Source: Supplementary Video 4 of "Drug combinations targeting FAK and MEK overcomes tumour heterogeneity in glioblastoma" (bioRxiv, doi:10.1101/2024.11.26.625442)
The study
The authors look for drugs to combine with loss or inhibition of focal adhesion kinase (FAK) in glioblastoma, and test FAK inhibitors (such as VS4718) with MEK inhibitors (such as trametinib) on patient-derived human glioblastoma stem cells in 2D and 3D.

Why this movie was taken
It is one of four movies of the 3D spheroid invasion assay. About 2000 cells per well form one spheroid over 3-4 days in a U-bottom low-attachment well, are overlaid with Matrigel, then treated. The four conditions are DMSO vehicle, trametinib, VS4718, and both drugs. The caption does not say which one this is; file order suggests the combination, but that is unsure. The exact cell line is also not stated for the movie. Images are label-free transmitted light (IncuCyte S3, 10x), greyscale, one panel, no fluorescent marker. The methods give one image every 3 h over 12 days; whether the 121 frames follow this exactly is unsure. No clock or scale bar is visible in the frames supplied.

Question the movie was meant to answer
How do the spheroid core and the area around it change over time under this treatment?

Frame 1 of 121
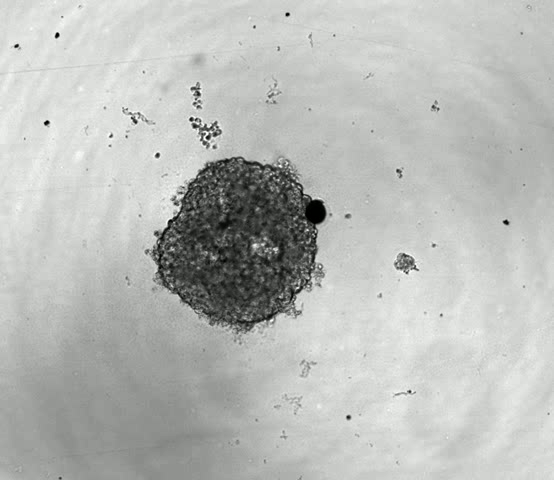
Patient-derived glioblastoma stem cells have packed together into a spheroid, a small avascular stand-in for a tumour, held together by cell-cell adhesion because the low-attachment well offers nothing to grip. The Matrigel overlay changes that by supplying laminin and collagen IV. In other work, integrins binding such matrix activate FAK, which drives adhesion turnover, motility and survival, while growth-factor receptors and integrins feed RAF-MEK-ERK. Trametinib alone mainly arrested glioblastoma cells and left some more invasive [PMC7198577], and a FAK inhibitor arrested them and reduced neurosphere growth [PMC7281094]; covering each drug's gaps is probably why VS4718 and trametinib are paired. The assay asks whether rim cells invade the gel and whether the core grows, holds or breaks down; which treatment this well received is not confirmed.

At the start the spheroid is cohesive and not yet invading. Its thick, many-layered body blocks much of the light, and rounded cells form a nearly continuous, well-defined border with no strands or elongated cells reaching into the matrix. Small clumps of loosely attached cells cling to the rim, and others lie apart in the gel, probably cells that never joined or that were dislodged by the overlay, some perhaps dead. The smooth opaque sphere at the edge is probably an air bubble, not tissue. Without a viability marker, the dark centre reports thickness and cannot be read as necrosis.

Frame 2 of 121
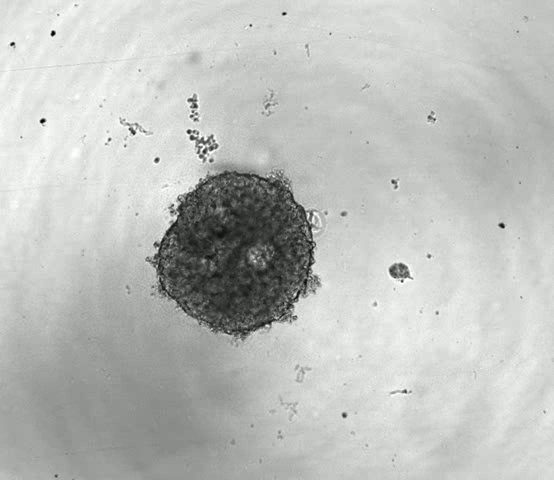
The spheroid is tightening, not yet invading. Its outline becomes rounder and smoother, individual cells at the rim are harder to tell apart, and the body looks denser while its width shrinks only a few percent. The small detached cluster in the gel does the same more clearly, going from a loose, knobbly clump to a compact oval. Cadherin adhesion and actomyosin tension probably pull the cells together, as in other spheroids recovering from handling, though a focus shift could add to the darkening. Such early rounding cannot be credited to a drug.

No cell strands enter the matrix, and the loose clumps remain at the rim. The spheroid and nearby clumps move together while specks elsewhere barely shift, so the gel is probably settling and carrying them; this is not migration. The opaque sphere has vanished, leaving a faint ring, which supports a bubble that dissolved or escaped.

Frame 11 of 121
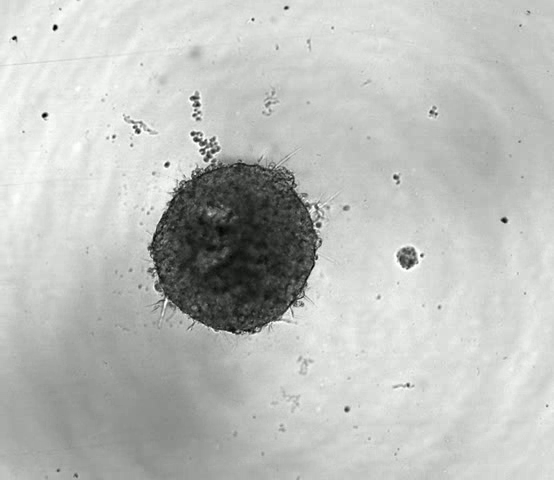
Rim cells have begun probing the matrix while the spheroid grows, about 27 hours on if frames are 3 h apart. Its diameter has risen roughly 5-6%, so the slight early tightening has reversed. Proliferation probably contributes, although spreading or flattening could also widen it. Loose clumps at the rim are now fewer and flatter, probably absorbed into the surface.

Fine spikes appear at the lower rim as early as frames 3-4, and by frame 11 straight, tapering processes radiate from several sites. These are probably actin-rich protrusions gripping Matrigel through integrins, an early step of invasion. No cell bodies have clearly left, so this is outreach rather than established invasion. Whatever the treatment, it has not abolished protrusion so far.

The detached cluster probes too: at frame 4 it throws out one straight process longer than the cluster is wide, draws it back to a stub by frame 5, changes shape and rounds up by frame 11. Its cells are therefore alive and able to grip matrix. The string of rounded cells stays inert. Pale patches in the core shift and darken, consistent with cell rearrangement, rotation or thickening; they do not show death.

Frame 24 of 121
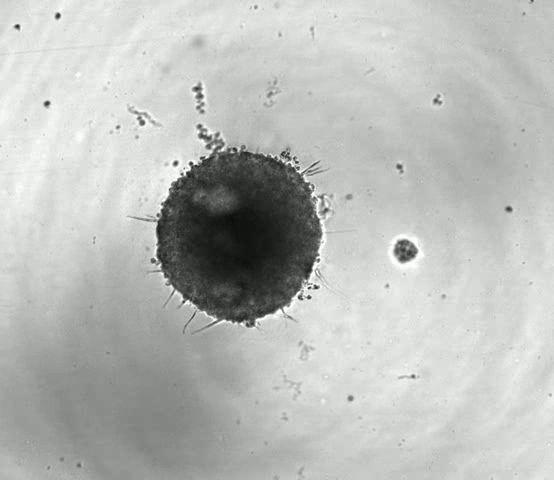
Growth in width has stalled while rim cells keep probing the matrix. The spheroid's diameter ends within a few percent of where it began, about 39 hours earlier if frames are 3 h apart, and its slightly angular outline rounds up again. Division may be slowing, balanced by death, or adding thickness rather than width. The core darkens progressively and most pale patches fade, even between frames of similar focus, which fits thickening or compaction but does not show necrosis. A MEK-inhibited culture could plateau this way, but one well cannot establish that.

Protrusions look sparse midway, then reappear at the rim, several at new sites. Focus changes hide fine processes, so this is not clear evidence of collective retraction, though their changed positions suggest turnover. They are not clearly longer than before, and no cell body follows them into the gel: probing has not become invasion. Small rounded cells stud the rim, either loosely attached or dying. The detached cluster stays compact and spikeless.

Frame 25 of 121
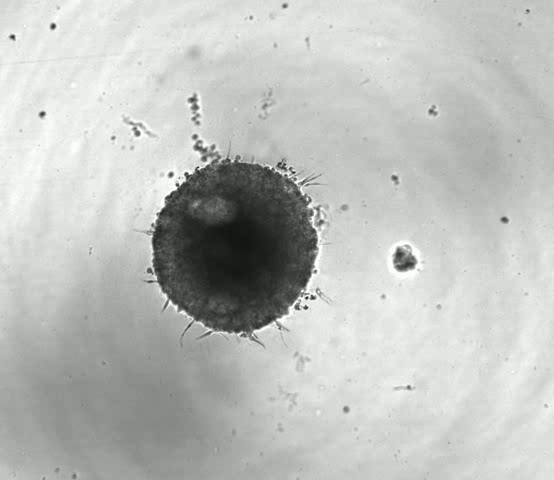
Rim protrusions are turning over within a single interval, about 3 h if the nominal rate holds, while the spheroid neither grows nor shrinks. Its diameter and dark core are unchanged, and the pale patches persist; spheroid and background specks are displaced together, so that shift is stage or gel movement. A fine spike now shows beside the loose clump and others emerge from the opposite rim, whereas several older processes look shorter or fainter. Rim cells are probably extending and withdrawing actin-rich processes as adhesions form and fail, though focus could hide some fine tips.

On the flank near the small loose cells, a slender body with a long tail now sits slightly farther from the rim and its tail looks shorter. This could be an elongated cell starting to leave, but one step does not establish invasion.

The detached cluster changes most: its smooth outline becomes lobed and it shifts slightly relative to nearby specks. Its cells are probably rearranging or pulling on matrix, although rolling or early loosening is possible.

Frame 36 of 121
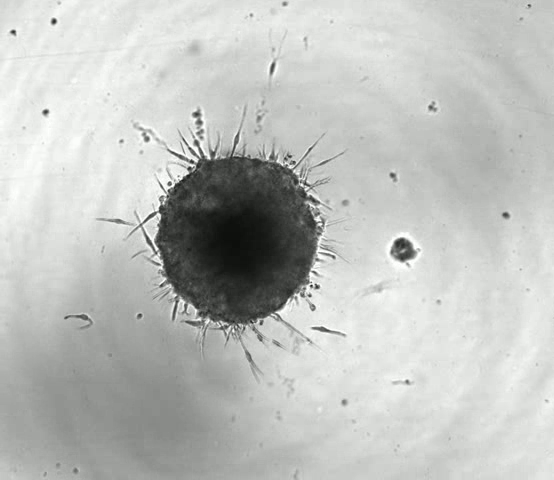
Probing has now become invasion. Over roughly 33 h, if frames are 3 h apart, rim cells lengthen into spindles around most of the border, and several bodies leave by about frame 31. One single cell travels steadily outward, about a fifth of the spheroid's diameter every two frames, with a forked leading process. Gliomas elsewhere migrate similarly, gripping matrix ahead and pulling the cell body forward by actomyosin contraction. The slender flank cell noted earlier has probably left too, drifting outward and out of focus. Another escapee rounds up, through stalling, division or death, and one bends into a hook, probably turning.

The core stays almost constant in width while its pale patch fades: cell loss may offset division, or growth may go into thickness. Necrosis is not shown. The treatment, whichever it is, has delayed invasion at most, not prevented it.

The detached cluster, rounded since frame 11, again extends one pointed process around frame 27, retracts it and rounds up, so its cells remain contractile.

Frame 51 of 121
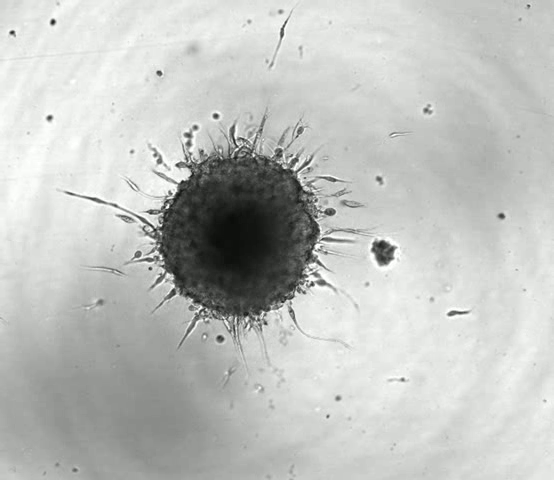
The invading cells are now pulling on the matrix as well as crawling through it. Specks on several sides of the spheroid are drawn inward, mostly more the nearer they lie, so this is gel strain rather than stage drift. Spindles probably grip Matrigel through integrins and haul it in with actomyosin. The detached cluster closes by roughly an eighth of a spheroid diameter, about half as far again as a speck at the same distance (0.08), so it is partly carried and partly crawls or is pulled. A rim spindle reaches its edge around frames 43-44 and draws back by 45, so brief direct tugging is possible. The cluster also turns angular.

Invasion widens: more rim cells become spindles, and new single cells appear in the gel. One small cell emerges beside the loose string at frame 40, moves about a quarter of a diameter outward in two frames, then rests compact. Another escapee travels about 0.8 diameters outward and the hooked cell straightens and leaves the field, while the earlier leader advances, then nearly stalls, bipolar and stretched.

The core narrows only about 2%, close to measurement error, and its border becomes ragged as spindles and rounded bodies accumulate. Cell departure probably contributes; the rounded bodies could be dividing, dying or retracting cells.

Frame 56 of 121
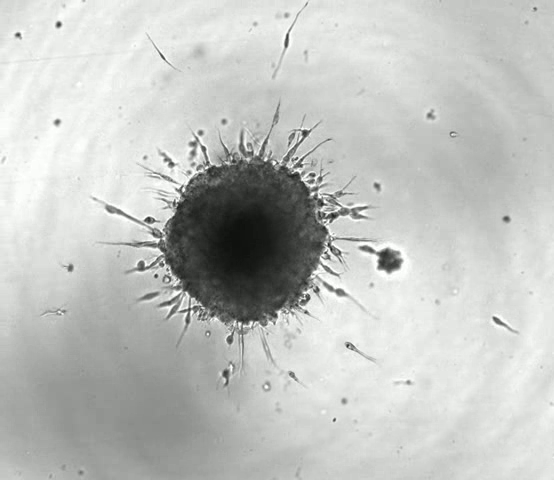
Dispersal continues, and one invading cell has now joined other tumour cells. On the side facing the detached cluster, a spindle leaves the rim, spans the gap within two frames, touches the cluster and then shortens into a stubby body still attached to it. Cadherin contact probably holds it there; whether a chemical cue, strained matrix or chance guided it is unknown.

Another cell moves its body about 0.35 spheroid diameters outward while the long process ahead of it shortens, as in the extend-grip-pull migration described earlier. Other escapees keep going, one rounding up after about 0.3 diameters, while a long rim cell draws its tip back.

The small cell that emigrated at frames 40-42 and then rested, mostly rounded, for about a dozen frames extends a process by frame 55 and becomes a spindle. Long rounding was therefore a pause, not death, in this invader.

The core's width holds within measurement error. The gel is still drawn inward near the spheroid: a speck above the cluster moves about 0.05 diameters closer while the far ones barely shift. The cluster itself no longer closes, so its own grip or the cell attached to it may be holding it back.

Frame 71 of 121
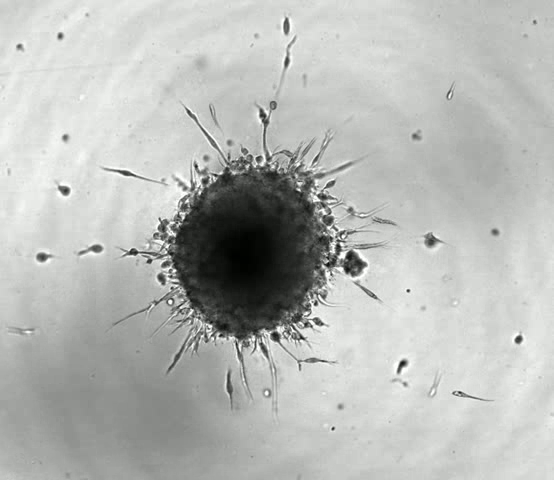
The spheroid is now reeling in its neighbour while it continues to shed invading cells. The detached cluster closes by about a quarter of a spheroid diameter, mostly after frame 61, and nearly touches the rim. A nearby speck is drawn in about 0.19 diameters, and more distant ones about 0.1 or less, so matrix traction probably does most of the work. The cell that had joined the cluster shrinks and parts from it by about frame 58; from frames 62-63 rim cells span the narrowing gap and may pull directly. The cluster, held in place until about frame 61, now follows the gel strain that never ceased around it.

New single cells leave several flanks. The old leader makes no outward progress, yet another cell passes alongside and ends up ahead of it, perhaps following a softened or aligned track. One distant escapee curls, then stays mostly rounded from frame 63 onward, roughly 24 h at the nominal rate and too long for ordinary mitosis, so stalling or dying is more likely.

The core's width holds despite these losses, and the collar of rounded and spindle cells thickens. Division could be replacing leavers, but none is resolved. The darker centre does not establish necrosis.

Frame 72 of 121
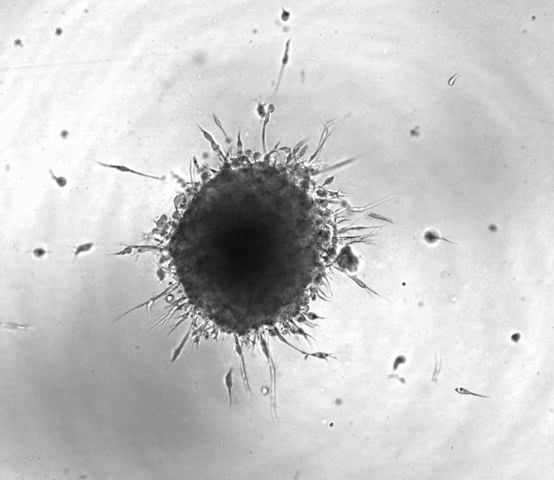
Invading cells go on cycling between reach and contraction, with body advance in some places and withdrawal in others, while the spheroid itself stays the same width. One loose cell on the side away from the cluster moves its body outward by about 0.07 spheroid diameters, into the space its leading process occupied, and then looks short and angular. The outermost cell ahead of the old leader also gains a little and rounds up, probably contracting, though division cannot be excluded. The old leader shortens its front process without advancing.

Near the rim, a long spindle pulls back to roughly two-thirds of its reach, probably because front adhesions slipped while its rear held, and a short new spindle appears beside it. Outgrowth is therefore reversible.

The detached cluster becomes more angular and moves about 0.03 diameters nearer, the same step as in the preceding intervals and matched by a neighbouring speck, so matrix traction is still carrying it; fusion is not shown. The centre looks paler because the whole image brightened, not because tissue was lost.

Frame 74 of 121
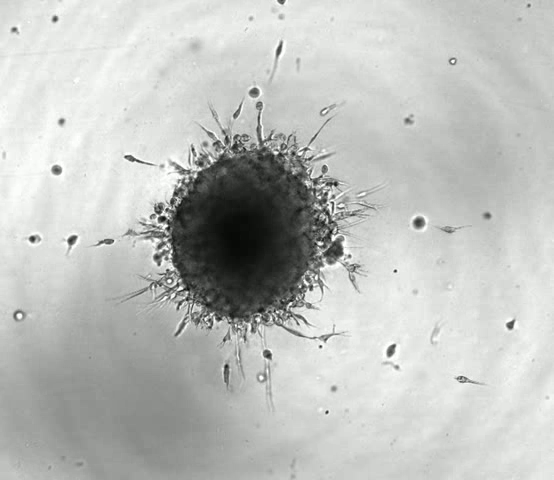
Dispersal is still active: several spindles carry their bodies outward, while several other cells lose their shape and round up. A spindle opposite the cluster leaves the rim by about a tenth of a spheroid diameter, and another below the cluster advances almost as far with a newly forked front, as expected if front adhesions hold and actomyosin moves the body. Below the lower rim, one cell body moves out and rounds up. A long, out-of-focus process lies just beyond it, but nothing shows that the two belong to one cell.

At least three loose cells withdraw processes and become nearly spherical; mitotic entry, stalled adhesion and early death all fit, and persistence would help separate them. A slender cell also separates from a distant rounded one, through division or simply crawling out from beside it; no cleavage is resolved.

The cluster moves about 6% of a diameter nearer and now abuts the rim collar, while a neighbouring speck is drawn in less. Direct pulling probably adds to gel traction, but fusion is unproven. Core width holds within error.

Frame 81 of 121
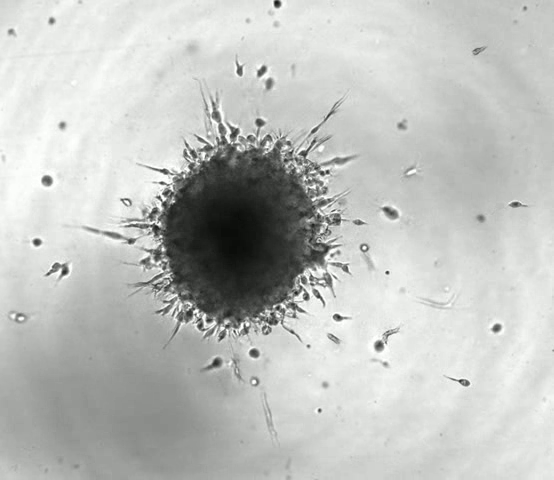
Rounding is a reversible pause for at least some invaders. The rounded cell beyond the rim nearest the old leader forks by frame 76, and the large rounded cell outside the cluster's flank extends a process by frame 79, then moves back toward the spheroid. Early death is therefore unlikely for these two; brief adhesion loss fits, as might mitosis in the first.

Dispersal is not purely outward. The slender cell near that large one travels about half a spheroid diameter away, whereas a spindle on the opposite flank returns toward the rim. Two loose cells meet by frame 79 and are still together at 81; whether they adhere or merely touch is unclear. Nearby, a rim spindle reaches out roughly 0.4 diameters. Below the spheroid, the long out-of-focus process slides outward as a cell of its own while the rounded cell next to it stays put.

The cluster has sunk into the collar, its angular outline blending with rim spindles, so merging is likely. Core width holds.

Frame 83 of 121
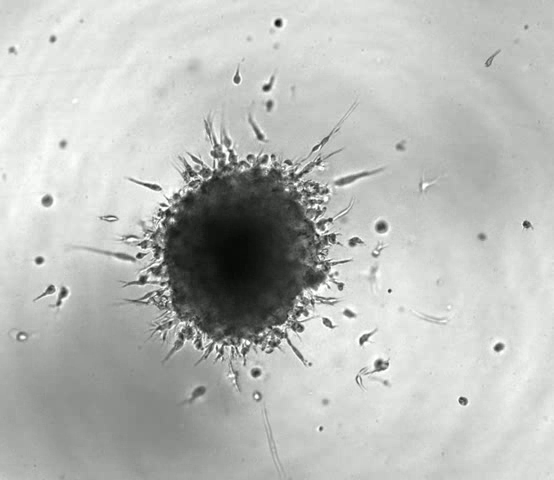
Rim cells are now detaching on several flanks within about 6 h at the nominal rate, after correcting for a displacement the whole field shares. Nearest the head of the field's loose trio, a rounded cell tethered to the rim by a thin stalk sends a process outward, then loses its stalk, as expected when front adhesions form and the rear releases. Between the old rim spikes and the cluster, a large spindle travels roughly 0.12 spheroid diameters and comes free. Small cells beyond the cluster's flank move up to about 0.2 diameters, one bending into a hook, probably while turning.

Other invaders pause: two distant cells withdraw their processes and round up almost in place, which by itself does not indicate death.

The two loose cells that met by frame 79 now separate, so their contact was transient rather than stable adhesion.

The cluster loses its spikes and becomes a blunt bulge on the core, strengthening the case for merging. Core width holds, so these losses are small or replaced.

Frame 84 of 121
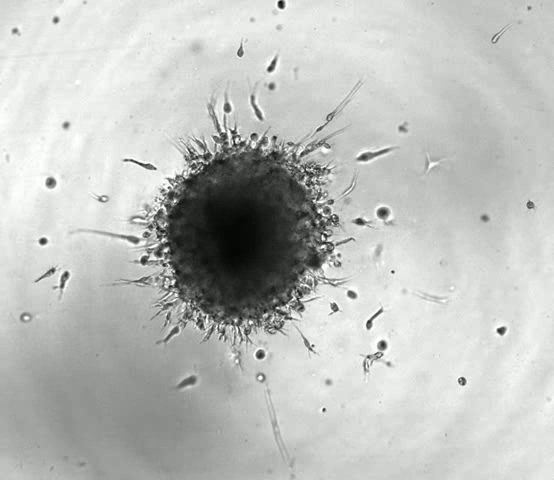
Invading cells go on leaving the spheroid by moving their bodies into processes they have already extended. After allowing for a displacement the whole field shares, a rim cell beside the one that lost its stalk at frame 83 carries its rounded body outward by about a tenth of a spheroid diameter, far more than its leading tip advances. On the flank below the cluster, a thick rim spindle does much the same: its body now sits where its tip was, the rear thins to a thread and the front forks. Front adhesions probably hold while actomyosin contraction drives the body forward.

The large spindle freed by frame 83 advances another tenth of a diameter, and a loose cell on the far side gains about half as much, so dispersal is not confined to one flank.

Near the cluster, more rim cells look rounded; retraction, division, death or focus could explain this. The cluster stays embedded, and core width holds within error.

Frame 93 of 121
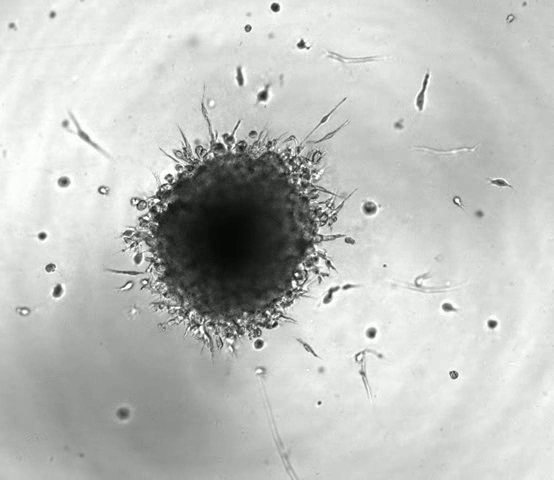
Invading cells keep dispersing, but each sets its own pace and direction, and the invaded zone stops expanding: the area that cells occupy outside the core peaks near frame 87. The large spindle freed by frame 83 travels about half a spheroid diameter over roughly 27 h at the nominal rate, turning as its forked front resolves into one process, so probably one branch wins the traction. A smaller cell on the same flank moves outward at least 0.4 diameters. Another escapee on the far side nearly rounds up, then re-elongates and advances, strengthening the case for reversible pausing; one beyond the lower rim rounds by frame 89 and stays so, fate unknown.

On the flank below the cluster, the thick spindle stretches far into the gel, then shortens with its rear free of the rim.

Specks and rounded bodies in the gel still shift inward on some sides but scarcely on the cluster's side, so matrix traction continues, less evenly. The cluster's dark bulge fades into the core outline, making merging more likely.

Away from the cluster, the collar has fewer long spindles and more rounded cells, probably through departure and retraction, although focus contributes. Core width rises by no more than 2%.

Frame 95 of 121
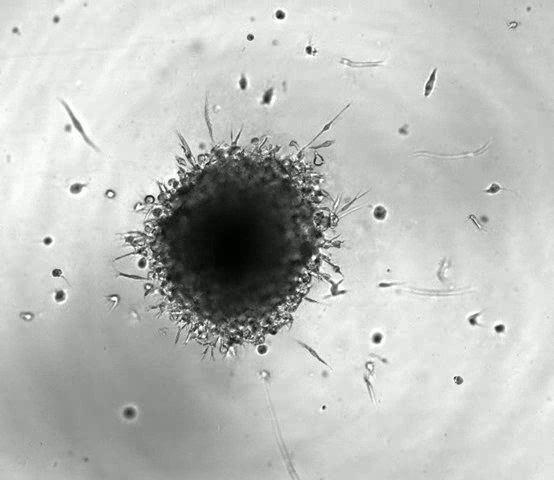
Invaders keep moving, and several resting cells are repolarising. After allowing for the shared field shift, a large spindle far from the spheroid slides its body about a tenth of a spheroid diameter into the process ahead, while its tip advances much less, so grip and contraction still work. On the opposite side, another spindle moves outward by a similar distance, and a third cell, with a newly forked front, gains slightly more.

Just outside the rim, two touching cells part: one travels outward about a fifth of a diameter, while the other branches and reaches back to the rim. They could be neighbours or recent daughters, but no division is seen.

On the far side, two rounded cells extend processes, and one shifts slightly toward the spheroid. Rounding therefore did not mark death in these cells.

A fan of fine spikes spreads beside large rounded rim cells, while a nearby process shortens. Core width holds, so continuing departures leave no measurable loss.

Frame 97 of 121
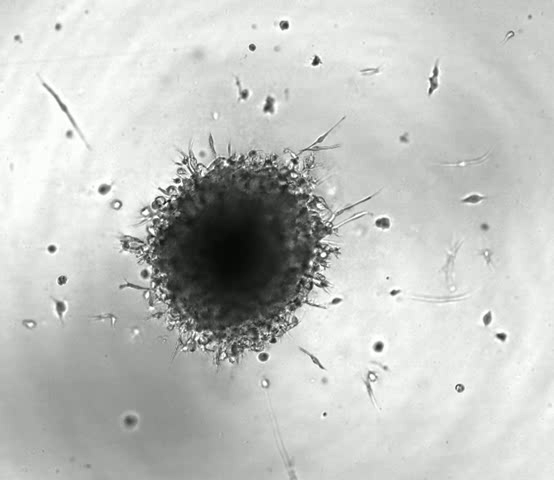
Traffic around the spheroid now clearly runs both ways. After allowing for the shared field shift, a long spindle on one side pushes its leading tip about a quarter of a diameter outward, with body and rear following less, so it stretches as it advances. Nearby, a rounded cell moves about 0.15 diameters toward the spheroid, the way its process pointed. Across the field, a tailed cell returns by a similar distance, its tail trailing. Displacement this local, while neighbouring specks barely shift, is mostly active migration rather than gel strain.

At the rim, one long protrusion withdraws most of its length, whereas the spikes in the earlier fan lengthen and thicken into spindles. The branched cell that had reached back to the rim lets go and becomes compact, so that contact was transient.

One bright rim cell disappears, briefly leaving granules; fragmentation is possible, but focus loss could mimic it. Core width holds, so local losses and returns produce no measurable net change.

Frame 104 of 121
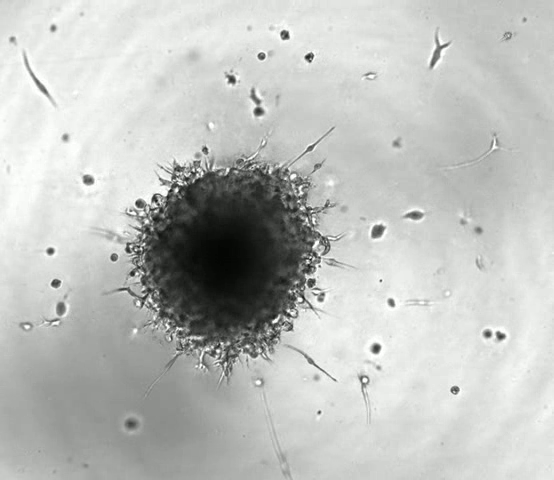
Invading cells keep dispersing without a common direction, over about 21 h at the nominal rate. After allowing for the shared field shift, a forked spindle on the side beyond the old cluster site advances nearly 0.2 spheroid diameters outward. A cell with a long curved process carries its body roughly 0.2 diameters to where its tip had been and branches there, probably sampling new adhesion sites. Another distant spindle moves about as far, its rear catching up more than its front. On the cluster's old side, a cell crawls steadily about 0.3 diameters inward; such persistence supports active return.

One near-rim spindle roughly doubles in length while its body stays put, gripping matrix at both ends. Long protrusions on one flank withdraw by about frame 101, as new ones reach out elsewhere, so rim probing still turns over.

Two outlying cells come together and round up; whether they adhere is unclear. Two rounded cells beside the rim disappear into or against it, perhaps helped by a small displacement of the spheroid itself.

Core width edges up about 2%, one step in a slow rise that has left it some 9% wider than at its narrowest, near frame 56. Slow division or returning and settling rim cells could both contribute; the dark centre still does not establish necrosis.

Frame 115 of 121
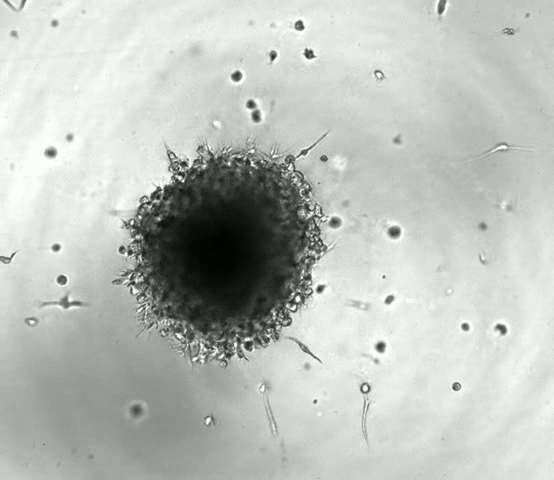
Invading cells keep dispersing, but rim outreach is weakening. Over roughly 33 h at the nominal rate, two spindles farthest from the spheroid crawl outward to and past the field edge, and a rounded cell beyond the rim moves about a quarter of a spheroid diameter outward. From the lower rim a spindle breaks free by about frame 109, travels roughly 0.3 diameters, then shortens and rounds up.

Two loose cells converge, touch by frame 108, and separate; one elongates toward the spheroid and nearly reaches the rim, rounded again. They could have swapped places while touching. The outlying pair that met by frame 104 also parts, so these contacts are brief, not stable adhesion.

At the rim, new spikes rise around frames 111-113 and withdraw by 115. Many long side protrusions are gone, two large rim spindles shorten by about a third, and the area occupied outside the core falls by roughly a seventh, probably as cells lose front grip, though focus can hide fine tips. Matrix traction has not stopped: a speck below the spheroid is drawn in another 0.07 diameters. Whether drug, age or nutrient depletion weakens outreach is unknown.

The core does not simply hold: it widens by about 4%, as rounded cells pack against it. Slow growth or collar cells settling onto the surface could explain this.

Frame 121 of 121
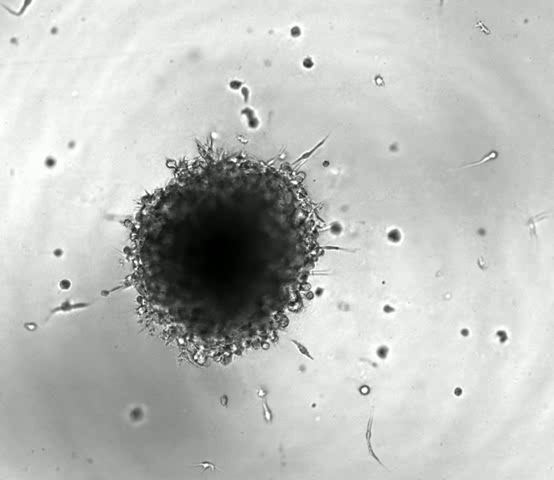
The spheroid ends the movie still shedding motile cells, about 18 h on at the nominal rate. The escapee that rounded up by frame 115 refolds into a forked spindle and crawls about a quarter of a spheroid diameter farther out, so its rounding was a pause. Behind it, a compact cell leaves the lower rim from frame 118 and gains roughly 0.15 diameters. A slender spindle pulls away from the rounded cell it touched, while two cells leave the field.

Movement still lacks one direction: a loose cell crawls inward, touches a rounded neighbour by frame 119 and stretches between it and a resting pair, probably gripping both.

Rim outreach redistributes, with new spikes on two opposite flanks as others withdraw, but it does not recover: the area occupied outside the core edges down a few percent more, to roughly a quarter below its peak near frame 87.

The core widens a further 1-2% and does not break down. It ends about 15% wider than at its narrowest, near frame 56. That is slow net growth, or collar cells settling onto it, and does not separate arrest from division balanced by loss. Whatever this treatment is, it left invasion possible.

